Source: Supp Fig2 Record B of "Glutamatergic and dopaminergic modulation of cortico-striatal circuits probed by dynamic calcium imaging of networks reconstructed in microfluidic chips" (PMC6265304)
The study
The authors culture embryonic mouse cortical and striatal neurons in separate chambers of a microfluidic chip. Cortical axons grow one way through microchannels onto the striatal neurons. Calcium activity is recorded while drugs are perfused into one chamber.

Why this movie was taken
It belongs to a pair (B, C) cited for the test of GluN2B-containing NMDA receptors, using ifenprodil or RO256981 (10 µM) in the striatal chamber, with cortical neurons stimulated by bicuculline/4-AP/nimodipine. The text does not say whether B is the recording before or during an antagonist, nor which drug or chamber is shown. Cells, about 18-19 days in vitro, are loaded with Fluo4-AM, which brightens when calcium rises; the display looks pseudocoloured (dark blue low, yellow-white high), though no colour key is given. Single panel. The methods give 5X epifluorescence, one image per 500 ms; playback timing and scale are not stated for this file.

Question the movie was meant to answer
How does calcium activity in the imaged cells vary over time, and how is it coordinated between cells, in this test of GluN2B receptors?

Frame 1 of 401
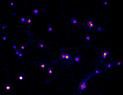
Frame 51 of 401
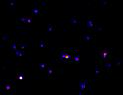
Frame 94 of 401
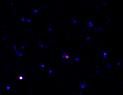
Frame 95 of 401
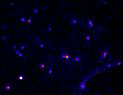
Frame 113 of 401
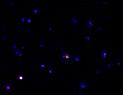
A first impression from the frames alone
Close burst pairs are followed by a nearly fixed rest that is no longer than the rest after single bursts. From the noted onsets, the rests after the pairs are 21, 20, 21, 20 and 22 frames (onsets at 30, 63, 94, 124 and 345). The intervals after single bursts from frame 124 on range from 12 to 26, and in the slow regime are 25, 25, 26, 24 and 21. If adaptation or depletion simply added up over two bursts, pairs should need the longer recovery, and they do not. Inference: a second burst may reset the network to a defined state (for example a strong after-hyperpolarisation or full synaptic depression), while single bursts leave it in variable states from which ignition is more random. This qualifies the earlier note that adaptation sums across the pair. Few pairs are available, the first gap is known only as at least 8 frames, and counting the 12-frame gap at 214-226 as a pair adds a rest of 18.

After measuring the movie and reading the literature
Burst pairs need no clearly longer recovery
In one cultured network the pause after five close pairs of bursts averaged the same as after ten other bursts, perhaps because the second burst of each pair was shorter; that this pause has a nearly fixed length is not established.

What cannot be tested comes first. Mechanism is out of reach: movie B shows only calcium in the striatal chamber, at 2 Hz, before the GluN2B blocker. And the pattern offered as special, a fixed rest after burst pairs, is significant in none of the four other burst-bearing movies opened.

The reader's timing is nearly right. Movie B holds 22 bursts, with five close pairs 10 to 13 frames apart, about 5 to 6 seconds. The next burst follows the five pairs after 20.3, 21.5, 19.4, 18.1 and 21.2 frames, and ten other bursts after 14 to 26 frames. The means are 20.1 and 20.4. A rest 2.5 frames longer after pairs remains possible, but no lengthening is seen.

The fixed length is weak. A plain shuffle gives p=0.006. But the rhythm changes near frames 124 and 240, and before 124 short and long gaps simply alternate, with no lone burst to compare. Shuffling within regimes gives p=0.083. In D, E and F the spread is also smaller after pairs, but with p of 0.13, 0.45 and 0.34; in A the two rests after burst groups are 69 and 47 frames. A modest effect is not excluded.

A plainer account of the equal means is that the second burst is smaller. It was shorter than the first in 5 of 5 pairs. Across all 21 intervals, burst duration followed the gap before it (rank correlation 0.68 to 0.79 by four measures) and did not significantly predict the gap after it. Because a raised baseline can fake short bursts, I re-measured with timing less sensitive to it: the rule held in B, even leaving out the pairs, and in A. It was borderline in F, failed in D and was absent in E. F, and D by one measure, also hint that longer bursts are followed by longer gaps, which the simple account does not predict.

The inference for B is that a burst runs until some resource falls to a floor, and an early second burst starts with less and stops sooner. Recovery would then start from the same place after one burst or two, with no special reset. Whether the resource is transmitter or excitability is untested. That the clock is cortical is inferred from the paper, where striatum follows cortex and is silent alone.

The duration rule is in print for cultured cortex, with this explanation (PMC3240185). The source paper, with all four figures and its supplement read, measures frequency and synchrony, not rests or durations.

Verdict: no longer rest after pairs is seen in B and is ordinary; the fixed rest is suggestive only; the reset is not supported.

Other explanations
1. Reader's reset by the second burst. For: SD 1.4 v 4.4, free shuffle p=0.006; SD lower after pairs in 4 of 4 movies where it can be computed (B, D, E, F). Against: within-regime p=0.083; significant in 0 of 4 other movies; A's two rests differ by 22 frames; second bursts are shorter, which does not suggest a deeper after-state. About 15%.
2. Alternating (period-two) rhythm at frames 9-124 (21.1/12.6/20.3/10.2/21.5/9.8/19.4), the long leg being regular as part of a steady cycle. Against: two later isolated pairs still give 18.1 and 21.2; no two shorts in a row has p=0.30 by chance. About 15% as the main cause; can also coexist with depletion.
3. Additive adaptation, longer rest after pairs. Against: -0.35 frames in B. For: interval reaches +2.5; from burst end +1.6 (p=0.33); E +2.6 (p=0.36). Not excluded; about 8%.
4. Display or compression artefact. A brightness step near 237 exists, but bursts are abrupt and field-wide and no frames repeat. For the durations, a raised baseline narrows half-width; re-measuring keeps the result in B and A and removes it in D. About 2% for B.

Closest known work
Nearest: PMC3240185 (opened; meeting abstract, rat cortical cultures on electrodes): 'The duration of intervals that preceded network bursts best predicted the length of the following network burst', read as depression to a low threshold in bursts then recovery, citing Tabak et al. 2001. Same: the duration rule seen in B and A. Differs: spikes not calcium, cortex alone, no comparison of rest after pairs and singles. Left as new: only that comparison, in one movie with 5 pairs, relayed to striatum.
PMC3795681 (opened passages; cortical cultures in bicuculline): events in series with ~1 s gaps, later ones weaker through fatigue; intervals between series fit a Poisson process with a refractory period, near-periodic when excitable. Differs: shorter gaps than the ~5 s here; no rest by event number in the passages read.
PMC5808224 (opened passages; model): adaptation rises to a set peak in every burst and recovers to a set trigger level, i.e. a reset at every burst.
PMC1857824 (opened passages): burst size and duration distributions only, in those passages.
Seven searches returned no paper comparing rest after pairs and singles; this was not exhaustive.

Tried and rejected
Cell-vote onsets with absolute thresholds missed dim late bursts in B and all bursts in E; log-scale whole-field detection with half-rise timing replaced it. Half-width was suspected of shortening second bursts through a raised baseline; derivative timing and a fixed local baseline were added: B and A held, F weakened, D and E did not hold, so the earlier statement that D repeats is withdrawn. Pair cut varied from 0.60 to 0.80 of the median interval: B's SD contrast runs from 1.1 v 4.7 to 2.5 v 3.6. In D, flashes before frame 100 and near 500, and in F a flash near 188-193, were cut or bridged; D was sampled every second frame. Small brightenings (115, 134, 192) considered as failed second bursts: at 115 the arc does not light clearly; none counted. Serial correlation of intervals: B -0.11 (p=0.65), E -0.46 (p=0.047).

